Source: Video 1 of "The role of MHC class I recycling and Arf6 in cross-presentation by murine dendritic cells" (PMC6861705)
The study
The authors examine how MHC class I molecules move through the endocytic pathway of mouse dendritic cells, and test what the small GTPase Arf6 does in that traffic and in cross-presentation of different forms of the antigen ovalbumin (OVA).

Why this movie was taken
It belongs to live imaging of Arf6 during antigen uptake. Cells of the mouse dendritic line DC 2.4, transduced to express Arf6-mCherry (taken to be the red channel), were placed in imaging chambers at 37°C and 5% CO2. Immune complexes of an anti-OVA antibody and DQ-OVA (200 μg/ml) were added. DQ-OVA is a self-quenched, fluorogenic OVA that brightens when degraded (taken to be the green channel; the colours are not labelled). A single optical plane was imaged every 30 s for about 1 h; the printed clock runs from 00:00 to 59:30 min:sec. There is one panel and no scale bar. A separate movie shows cells given soluble DQ-OVA.

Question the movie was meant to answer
Do immune complexes meet Arf6 in these cells, and where is Arf6 over the hour of exposure?

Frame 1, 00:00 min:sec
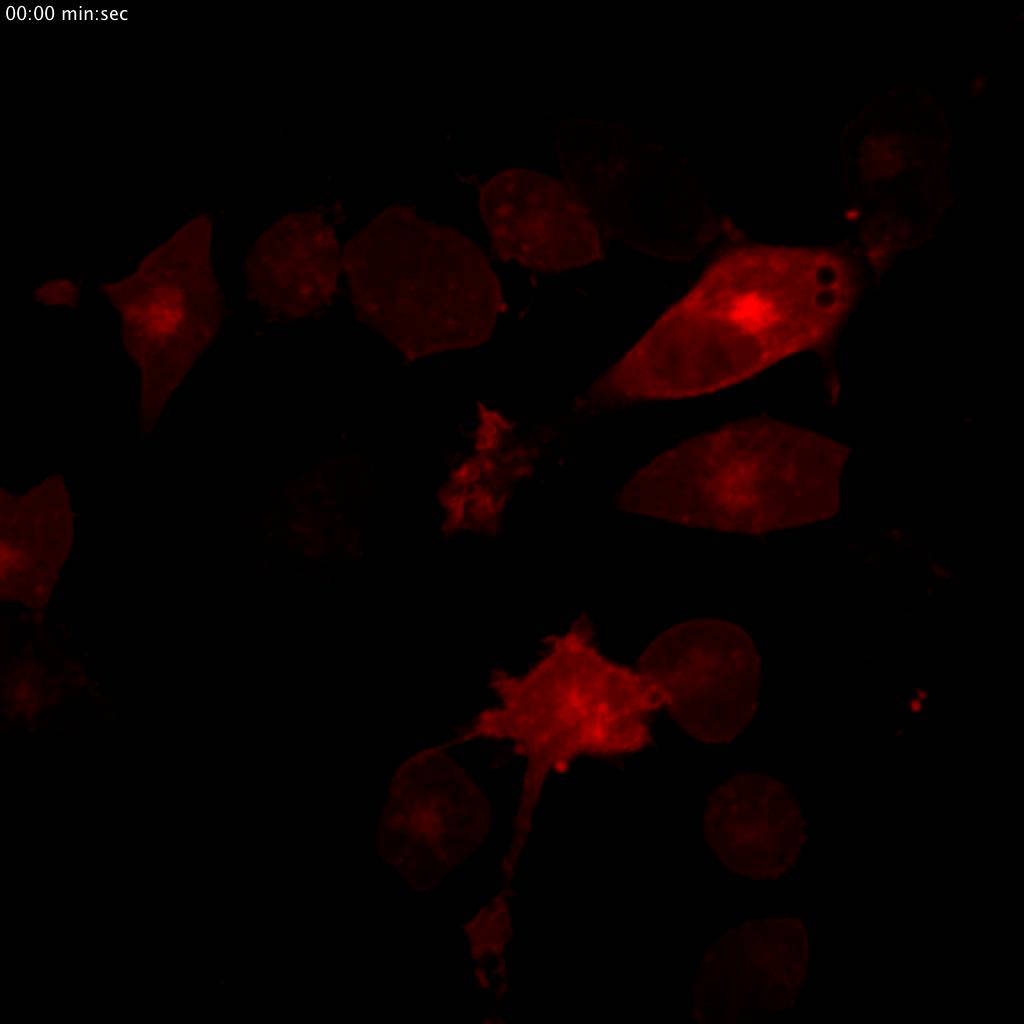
These dendritic cells sample antigen and can load peptides from it onto MHC class I, which is cross-presentation. Antibody-bound OVA should engage their Fcγ receptors, cluster them and be internalised. Proteases then cut the DQ-OVA, relieving its quenching, so its signal reports degradation more than arrival. Arf6 is a small GTPase that, in other cells, works at the plasma membrane and on recycling endosomes, driving actin ruffling and returning cargo such as MHC I to the surface. The experiment asks whether the complexes meet Arf6 on their way in.

At the start, no DQ-OVA signal is visible, so little antigen has been degraded; intact, quenched complexes could already be bound unseen. Arf6-mCherry outlines the cell edges, fills the cytoplasm and concentrates in a central patch in several cells, probably the juxtanuclear recycling compartment, though no marker confirms it. A highly expressing cell shows this patch beside its dimmer nucleus, plus two round vacuoles that exclude Arf6 from their lumen, perhaps macropinosomes formed earlier. Another carries Arf6 into spiky protrusions and a long process, consistent with active membrane remodelling. Expression varies widely between cells, and one optical plane cuts them at different heights, so brightness alone does not rank Arf6 activity.

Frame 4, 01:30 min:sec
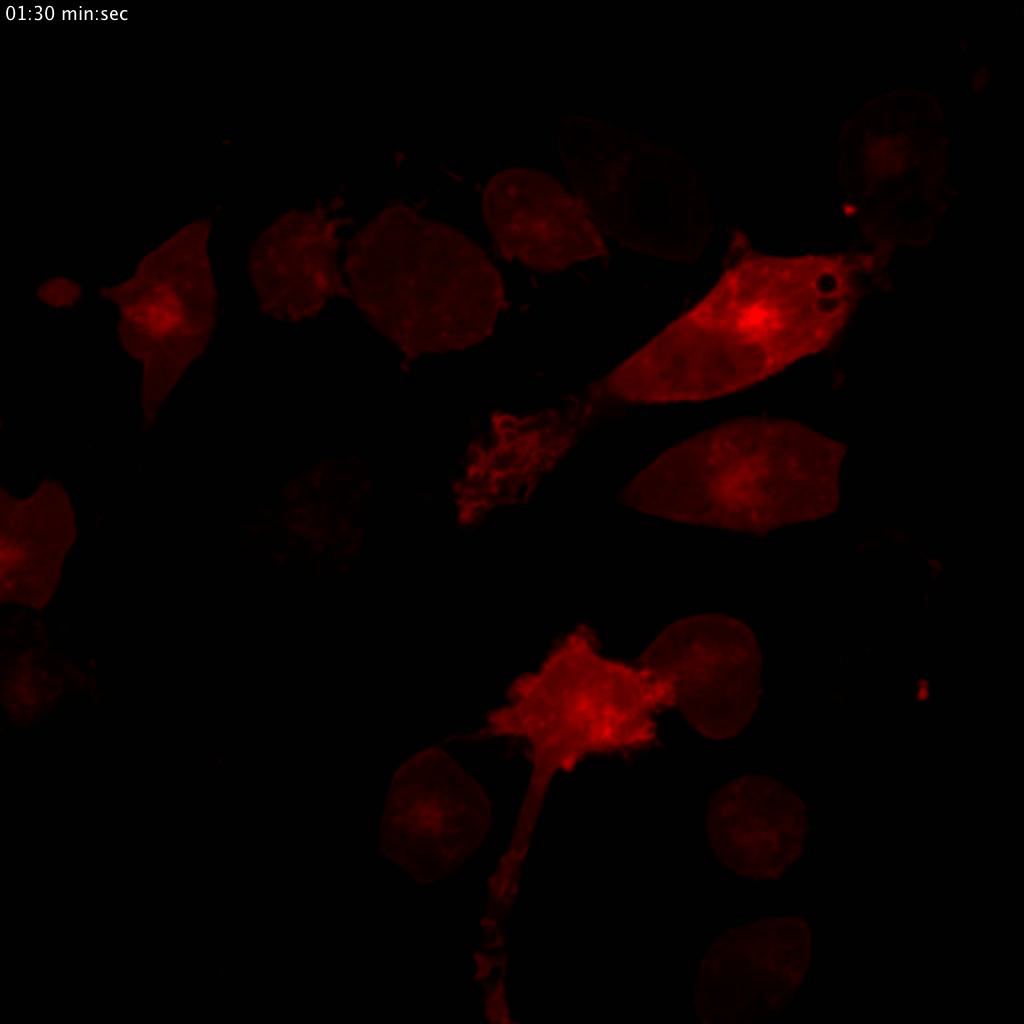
The dendritic cells are remodelling their surface from one 30-s frame to the next, while antigen breakdown is still undetectable: no DQ-OVA signal has appeared. Beyond the tapering end of the highly expressing cell, Arf6-mCherry moves from ragged clumps into a mesh of curved ridges, and a faint bridge now links them to the cell body. This is probably that cell's own thin leading sheet, whose folding ruffles cross the optical plane. Arf6 may accompany the actin-driven folding, but membrane stacked in folds would also concentrate the signal. At the opposite end, a thin process fades, consistent with retraction or with leaving the plane.

The spiky cell reshapes its long process, whose distal swelling gives way to ruffled membrane farther out, and a smaller rounded cell raises fringes toward its neighbour. The ruffling predates the first frame, so it cannot be credited to the complexes. The central Arf6 patches persist, so no wholesale shift to the surface is evident. One vacuole looks smaller and less dark, through shrinkage or moving out of plane.

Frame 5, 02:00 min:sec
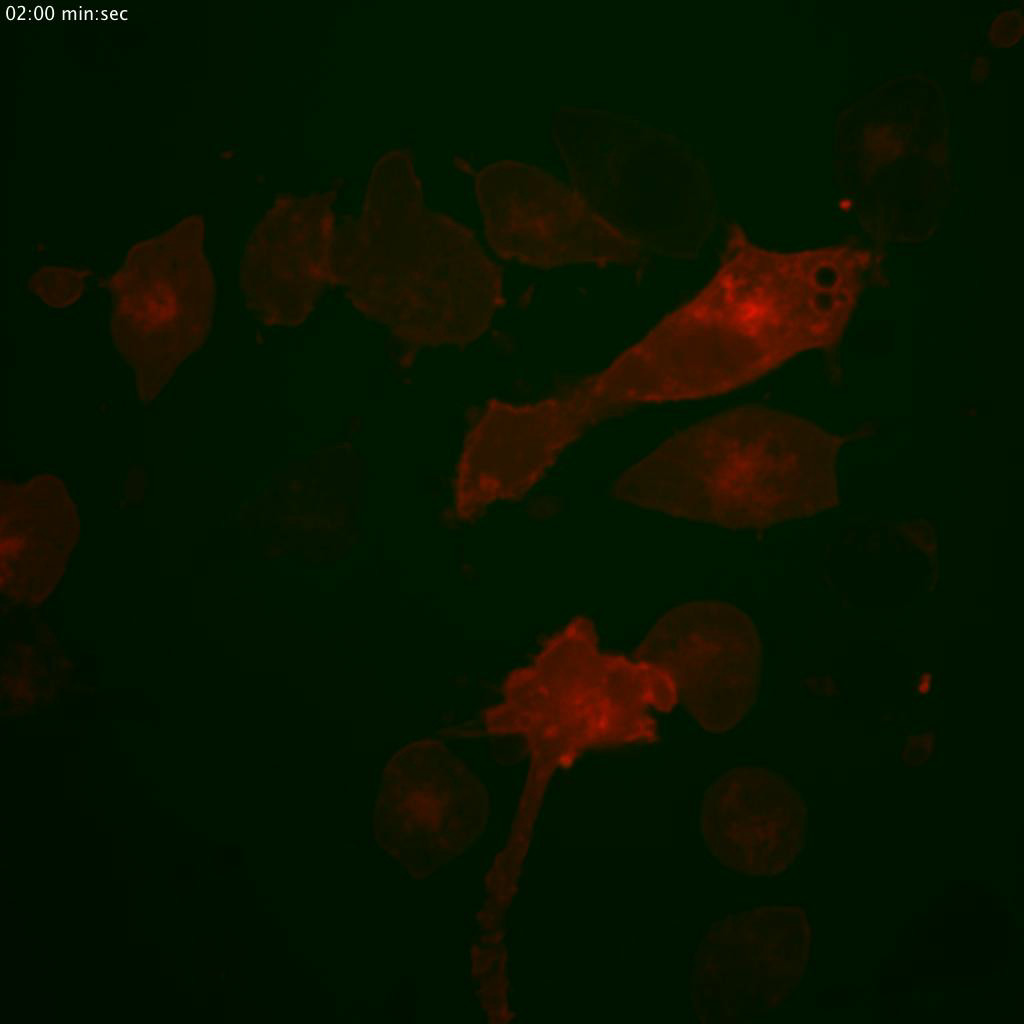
The dendritic cells have probably only now met the antigen. A faint DQ-OVA haze fills the medium, and the cells stand out as slightly darker shapes that exclude it, so their membranes are intact and the antigen is outside. That fits dissolved complexes whose quenching is incomplete, not degradation. The frames before it are therefore probably a baseline, and the earlier idea that complexes were already bound looks unlikely. The one internal exception is a small spot at the spiky cell's edge, where its long process leaves. It was already Arf6-mCherry-bright before the haze and shows weakly in the DQ-OVA channel as soon as antigen appears, which suggests a pre-existing bright or autofluorescent object more than captured antigen.

Arf6-mCherry now traces smooth edges on many cells at once, and the highly expressing cell's mesh has become a rimmed lobe joined to the body by a continuous neck. This confirms that the lobe belongs to that cell, but such a simultaneous change over 30 s suggests a focus shift, perhaps from the addition, more than Arf6 recruitment. Both vacuoles are again sharply dark, so the dimmer one had left the plane, not shrunk. Central Arf6 patches persist.

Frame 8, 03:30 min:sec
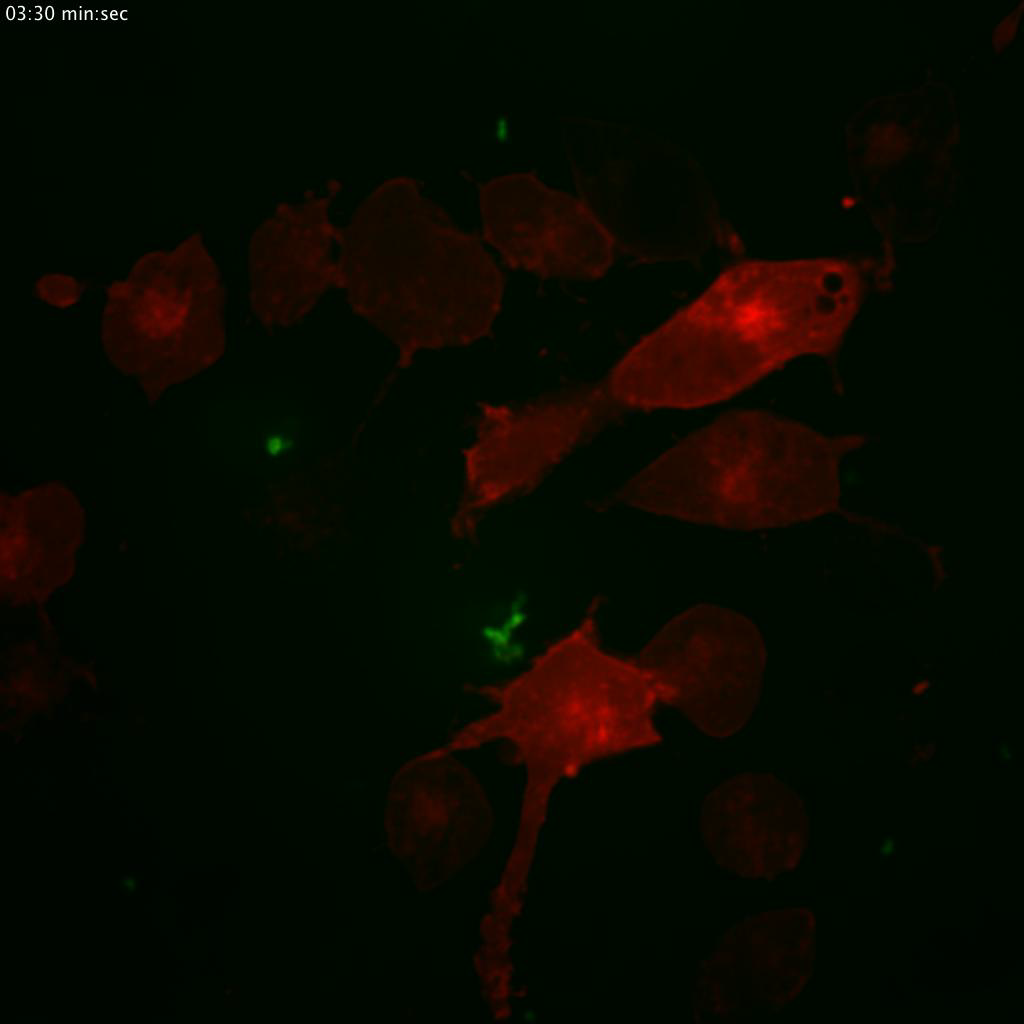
The antigen is now arriving as particles, still outside the cells. Branched and compact DQ-OVA clumps lie between the dendritic cells, the largest just off the spiky cell's edge, where a faint blur sharpened over about a minute into a branched cluster. Settling of large antibody–OVA lattices into the optical plane fits this best, with further clumping possible. Because clumps shine without having been eaten, DQ-OVA brightness alone cannot be read as degradation here, as my first note implied; packed OVA with residual fluorescence is probably enough. The medium's haze has faded, so it was perhaps the added bolus mixing away or light from unsettled complexes.

The spiky cell's rounded folds have given way to a taut, angular outline with a fine spike near the cluster, but a gap remains, and no Arf6-mCherry gathers at that edge. Fine processes also sharpen on cells far from any clump, so ongoing remodelling or a lower focal plane explains them better than a response to antigen. The central Arf6 patches persist.

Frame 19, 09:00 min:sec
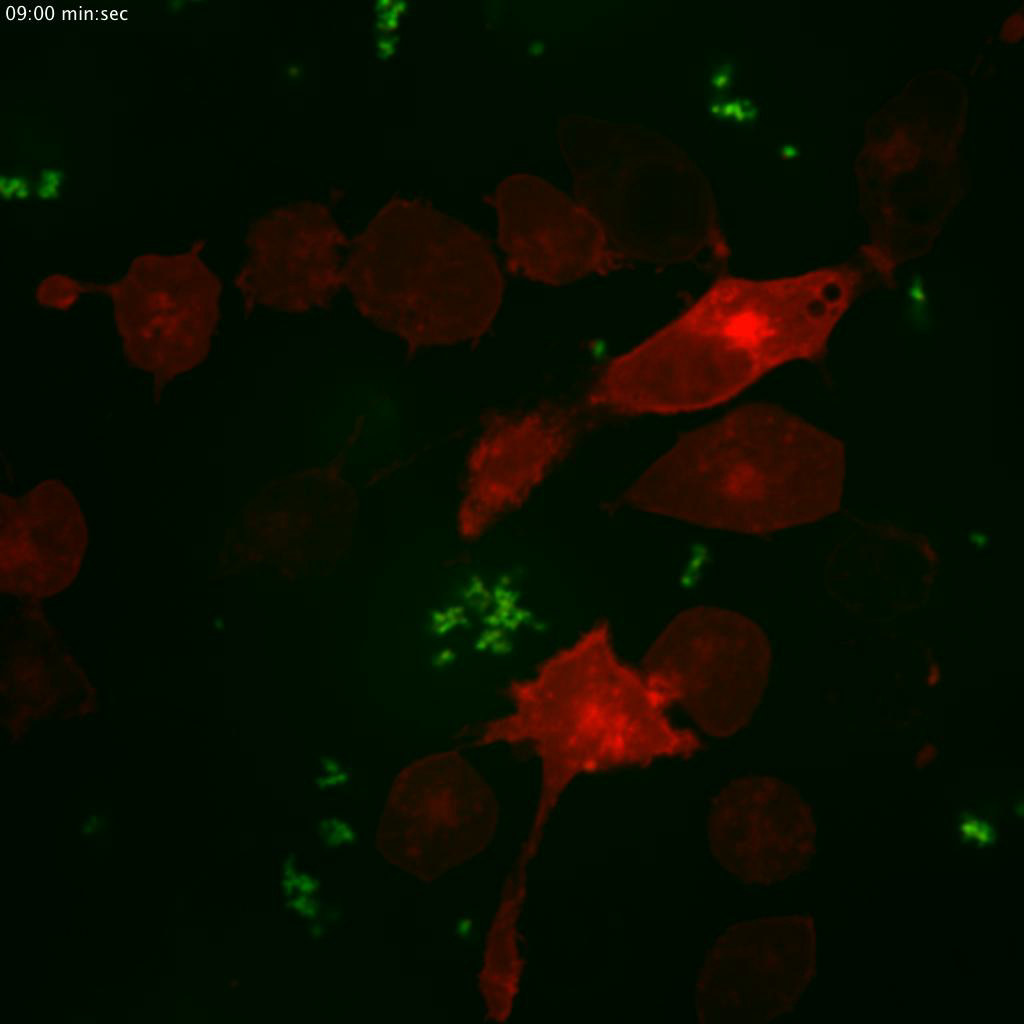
The antigen is still outside the Arf6-expressing cells: larger DQ-OVA clumps have come into the plane, none clearly lies within a cell, and degradation cannot yet be inferred. The main cluster beside the spiky cell spread until about 06:00, then held its place and shape, suggesting that complexes settled and anchored, perhaps to the glass or to an unlabelled cell. Clumps elsewhere appear, shift and vanish, so much of the antigen is still drifting. One cluster near a faint cell wandered off and blurred away, probably leaving the plane rather than being eaten.

The spiky cell raises Arf6-mCherry-rich folds toward the main cluster from about 05:30, yet a gap remains. It also ruffles on its far side, so this is not clear evidence of reaching for antigen. Its long process smooths into a spindle on a thinner stalk. The highly expressing cell's lobe narrows and its neck fades, consistent with partial retraction or a focus change. The central Arf6 patches persist.

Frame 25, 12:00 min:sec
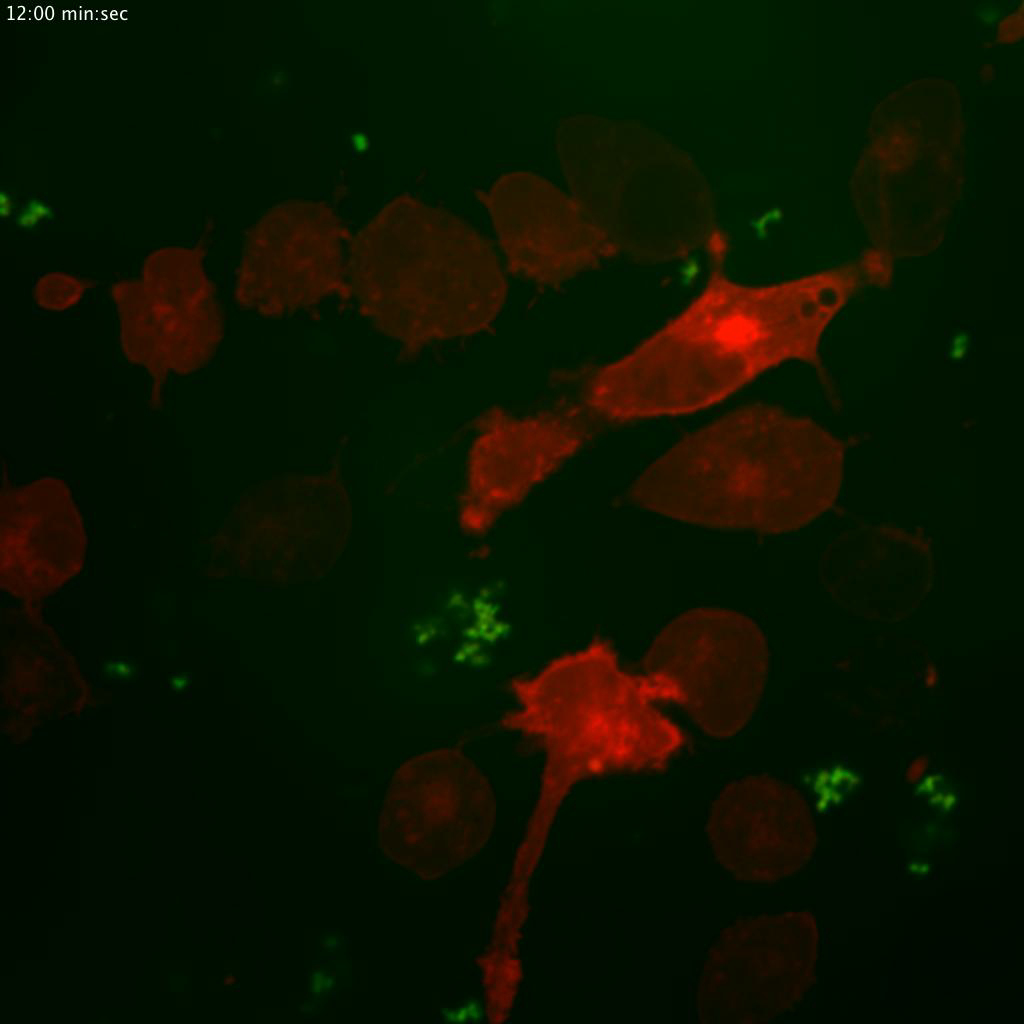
The dendritic cells keep remodelling while most antigen still passes them by. One DQ-OVA clump drifted up to the highly expressing cell's lobe by 10:30, sharpened, then blurred and was gone by 12:00. No DQ-OVA spots appeared inside the lobe, so the encounter probably ended without capture, although a clump that left the plane could still be touching the cell above or below it. Another clump has lingered beside a round cell since about 11:00, and may be settling there. The main cluster stays anchored, but its edges soften.

The spiky cell blunts its peak toward the cluster and draws in a side process, while its Arf6-mCherry-rich folds persist against the round neighbour, so its ruffling still shows no preference for antigen. The highly expressing cell now shows a thin process along its flank, possibly new or newly in focus. The haze returning from 11:30 is uneven, strongest around the row of cells beside the highly expressing cell, but covers cell-free areas too, so it does not report uptake. The central Arf6 patches persist.

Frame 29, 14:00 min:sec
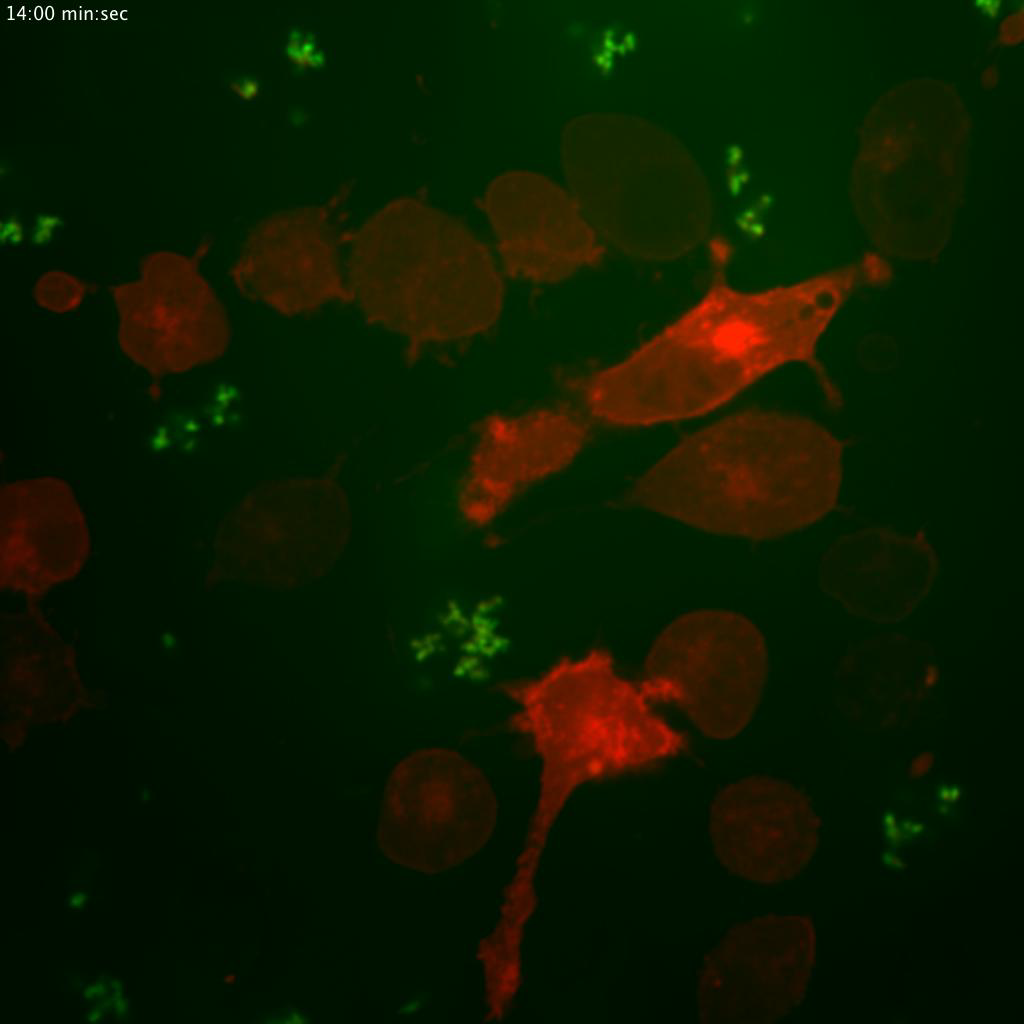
The antigen is still moving past the dendritic cells rather than into them. The DQ-OVA clump lingering beside the round cell had left by 12:30, so it had not settled there as I suggested. Other clumps gather beside the faint cell and pass the highly expressing cell's short knob, but neither cell gains internal DQ-OVA spots. Only the main cluster holds its place, which strengthens the case that it is anchored. Some drifting clumps carry Arf6-mCherry-channel specks while lying outside any visible cell; cell debris or bleed-through probably explains them, so overlap alone would not prove that Arf6 meets antigen.

The highly expressing cell's lobe becomes more compact, with Arf6 beading at its far end and the neck fading, consistent with continued retraction. Its flank process persists, so it is more than a focus flicker. The spiky cell keeps ruffling on several sides, and central Arf6 patches remain. The haze strengthens over cells and cell-free areas alike, so it does not indicate degradation.

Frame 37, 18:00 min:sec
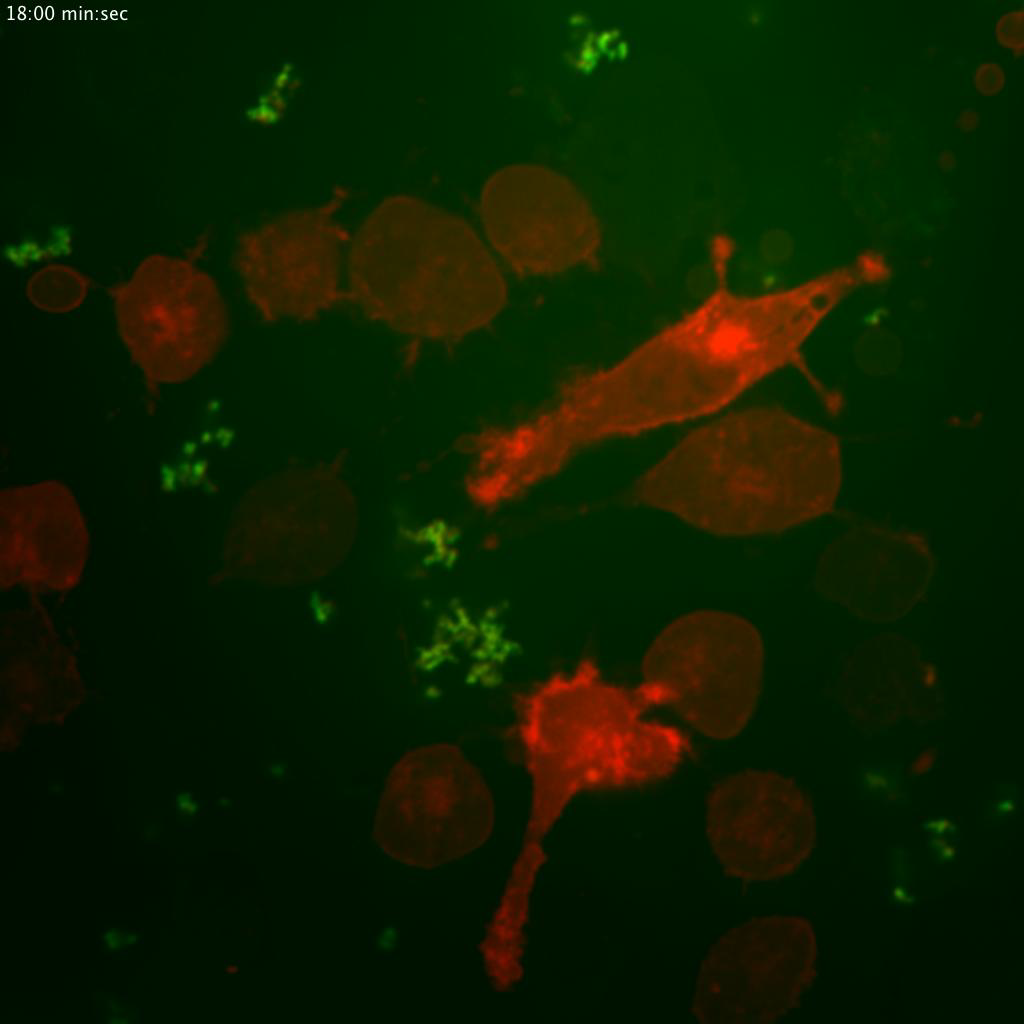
Two dendritic cells probably rupture in this interval. A pair of faint cells beyond the highly expressing cell lose nearly all their Arf6-mCherry between about 14:00 and 17:00, fastest after 15:30, while their neighbours stay sharp. They have not floated away: at 18:00 both footprints remain in place, one slightly brighter in DQ-OVA than the medium and the other no longer excluding it. Cytoplasmic Arf6 leaking out as antigen leaks in fits this better than loss of focus, but nothing here reports the cause.

The highly expressing cell is re-extending, or at least not withdrawing, its front. Arf6-mCherry refills the thinned neck between 14:30 and 16:00, and body and lobe stay joined by ruffled membrane. My reading of continued retraction was therefore probably wrong; the neck may have arched out of the plane. A DQ-OVA clump gathers off the lobe's tip from 14:30, but a gap persists and no DQ-OVA spots lie inside. This clump and the main cluster look stronger in the Arf6-mCherry channel; without cell contact, bleed-through explains that better than recruitment.

The spiky cell ruffles toward antigen and away from it alike. Central Arf6 patches persist in the other cells.

